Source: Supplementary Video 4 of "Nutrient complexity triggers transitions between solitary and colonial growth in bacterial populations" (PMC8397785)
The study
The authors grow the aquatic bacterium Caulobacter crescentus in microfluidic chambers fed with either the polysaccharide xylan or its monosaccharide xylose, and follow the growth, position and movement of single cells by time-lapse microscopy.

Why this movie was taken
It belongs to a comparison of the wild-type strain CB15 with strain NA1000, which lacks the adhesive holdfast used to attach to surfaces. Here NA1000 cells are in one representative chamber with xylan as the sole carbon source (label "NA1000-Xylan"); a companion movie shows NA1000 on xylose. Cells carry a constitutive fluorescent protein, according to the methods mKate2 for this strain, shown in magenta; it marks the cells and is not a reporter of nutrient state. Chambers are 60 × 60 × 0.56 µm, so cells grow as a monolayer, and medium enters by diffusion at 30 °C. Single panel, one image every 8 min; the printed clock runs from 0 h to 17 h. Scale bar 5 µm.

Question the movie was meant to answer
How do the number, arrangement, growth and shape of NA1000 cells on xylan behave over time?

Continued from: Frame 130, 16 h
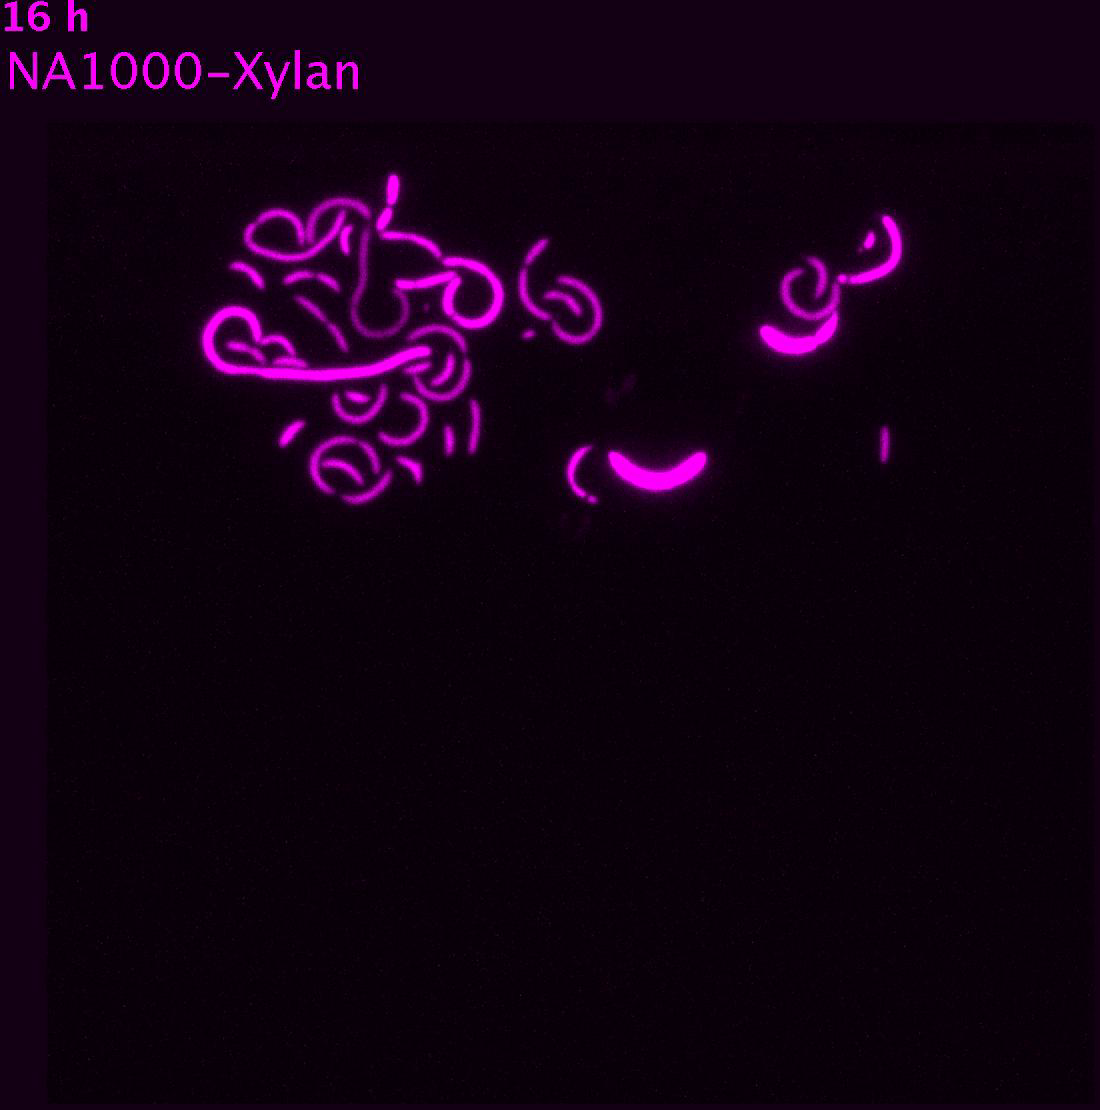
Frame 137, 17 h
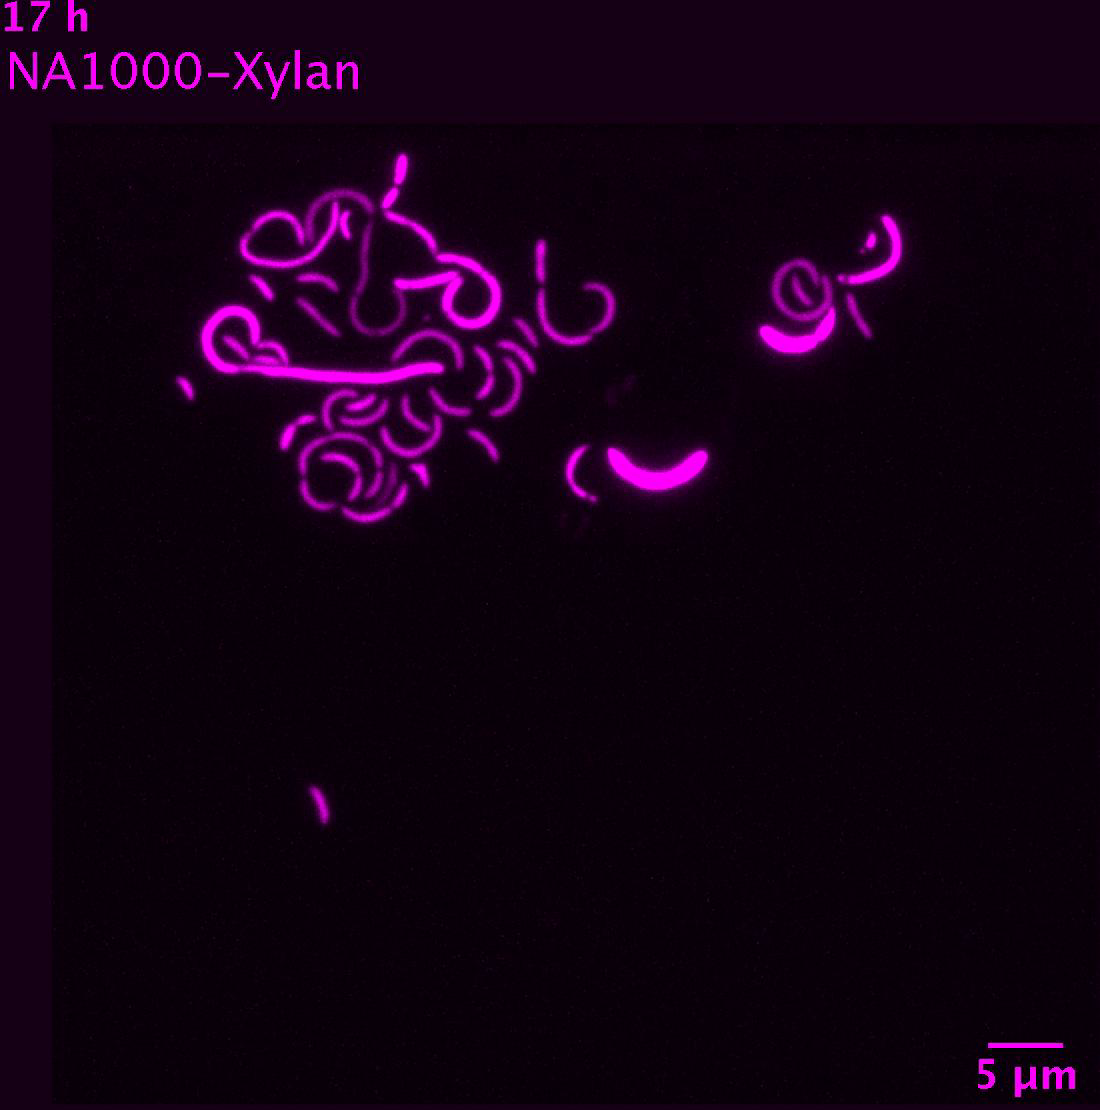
The NA1000 group keeps gaining cells on xylan, because septation in its long cells outpaces escape. Beside the tip of the long left arc, the ring with enclosed cells opens about midway, and its arcs fan outward, as expected if growing neighbours push on members that no holdfast binds. The large lower ring also breaks open, and short arcs crowd into it in the last step, either new daughters or cells that lodged there.

The detached set unwinds gradually, then loses its upper arch and enclosed arc within 8 minutes, so interlocking only delays departure. In the chain, the slender cell's inner end now lies free inside a closed ring, supporting division over coiling.

Short cells still roam. One crosses part of the empty chamber, then lingers there, and another settles beside the chain, so single cells may stop without holdfast.

The thick crescents stay arrested. Seventeen hours of growth thus leave one mixed-shape group and a mostly empty chamber, consistent with continual loss of daughters.

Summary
To feed on xylan, Caulobacter must first release sugars from it with surface or secreted enzymes (known from other work). NA1000 lacks the holdfast, and here most daughters freed early on leave. About forty short cells, mostly paired, start in one half of the chamber and barely grow in the first hour. By 2 h many are longer and more bent. From about 2 to 10 h numbers fall to roughly a dozen: divisions continue, but freed cells leave, usually within one or two images and probably by swimming. A few cells fade to ghosts, suggesting lysis.

From about 10 h the survivors elongate faster than they divide, forming slender arcs and filaments, some over 10 µm long and one nearing 20 µm by 14 h. Many then shed short pieces near their ends, later also dividing nearer the middle. After 12 h more daughters stay, tangled among the filaments, and by 17 h one group brings the total to about fifty. Two thick crescents are not seen to divide after 10 h.

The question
The movie answers partly. Number falls from 0 to 10 h, then recovers by 17 h to somewhat above the starting value, so net counts hide continued division and loss. Arrangement changes from scattered pairs and two small clumps (0 and 2 h) to sparse survivors (10 h), then one tangled group beside a mostly empty chamber (14 and 17 h). Growth is slow and uneven; from 10 to 17 h total cell length doubles in roughly 4.5 h, a minimum rate because cells leave. Shape shifts from short rods to long arcs, loops, rings and thick crescents. In the companion movies, CB15 on xylan builds a compact colony of short rods, while NA1000 on xylose stays loose and mostly short-celled, with a few long arcs. The loose arrangement therefore goes with the strain more than with xylan, though one chamber each cannot prove that the missing holdfast causes it.

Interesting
1. Long cells divide near their ends (10 to 14 h). Septation may lag behind growth, with MipZ still permitting sites near the poles. The pattern is fairly certain, its cause is not. Elsewhere, NA1000 filaments form when low phosphate, alkaline pH and excess ammonium combine, not from carbon exhaustion (PMC6703425); light or the shallow ceiling could also contribute. Image FtsZ and MipZ on xylan and xylose, varying phosphate, light dose and chamber height.

2. Two thick crescents widen without visible division beside slender neighbours (10 to 17 h). The one at the old clump also lengthens from about 4 to 7 µm, the chain one only modestly. Such growth, and growing neighbours, argue against simple starvation. A similar thick cell persists undivided on xylose, so xylan need not be the cause; damage or faulty width control is possible. Saturated brightness exaggerates width somewhat. Confidence in the division failure is high, in the cause low. Image MreB and the chromosome, and switch the cells to xylose to test recovery.

3. Curved cells appear to hold each other by interlocking (14 to 17 h), and a detached set unwinds before losing members. Curvature may partly replace adhesion in confinement. Confidence is moderate, since unseen links or incomplete separation could also hold them. Compare straight crescentin mutants and flagellum-less mutants, in shallow and deeper chambers.

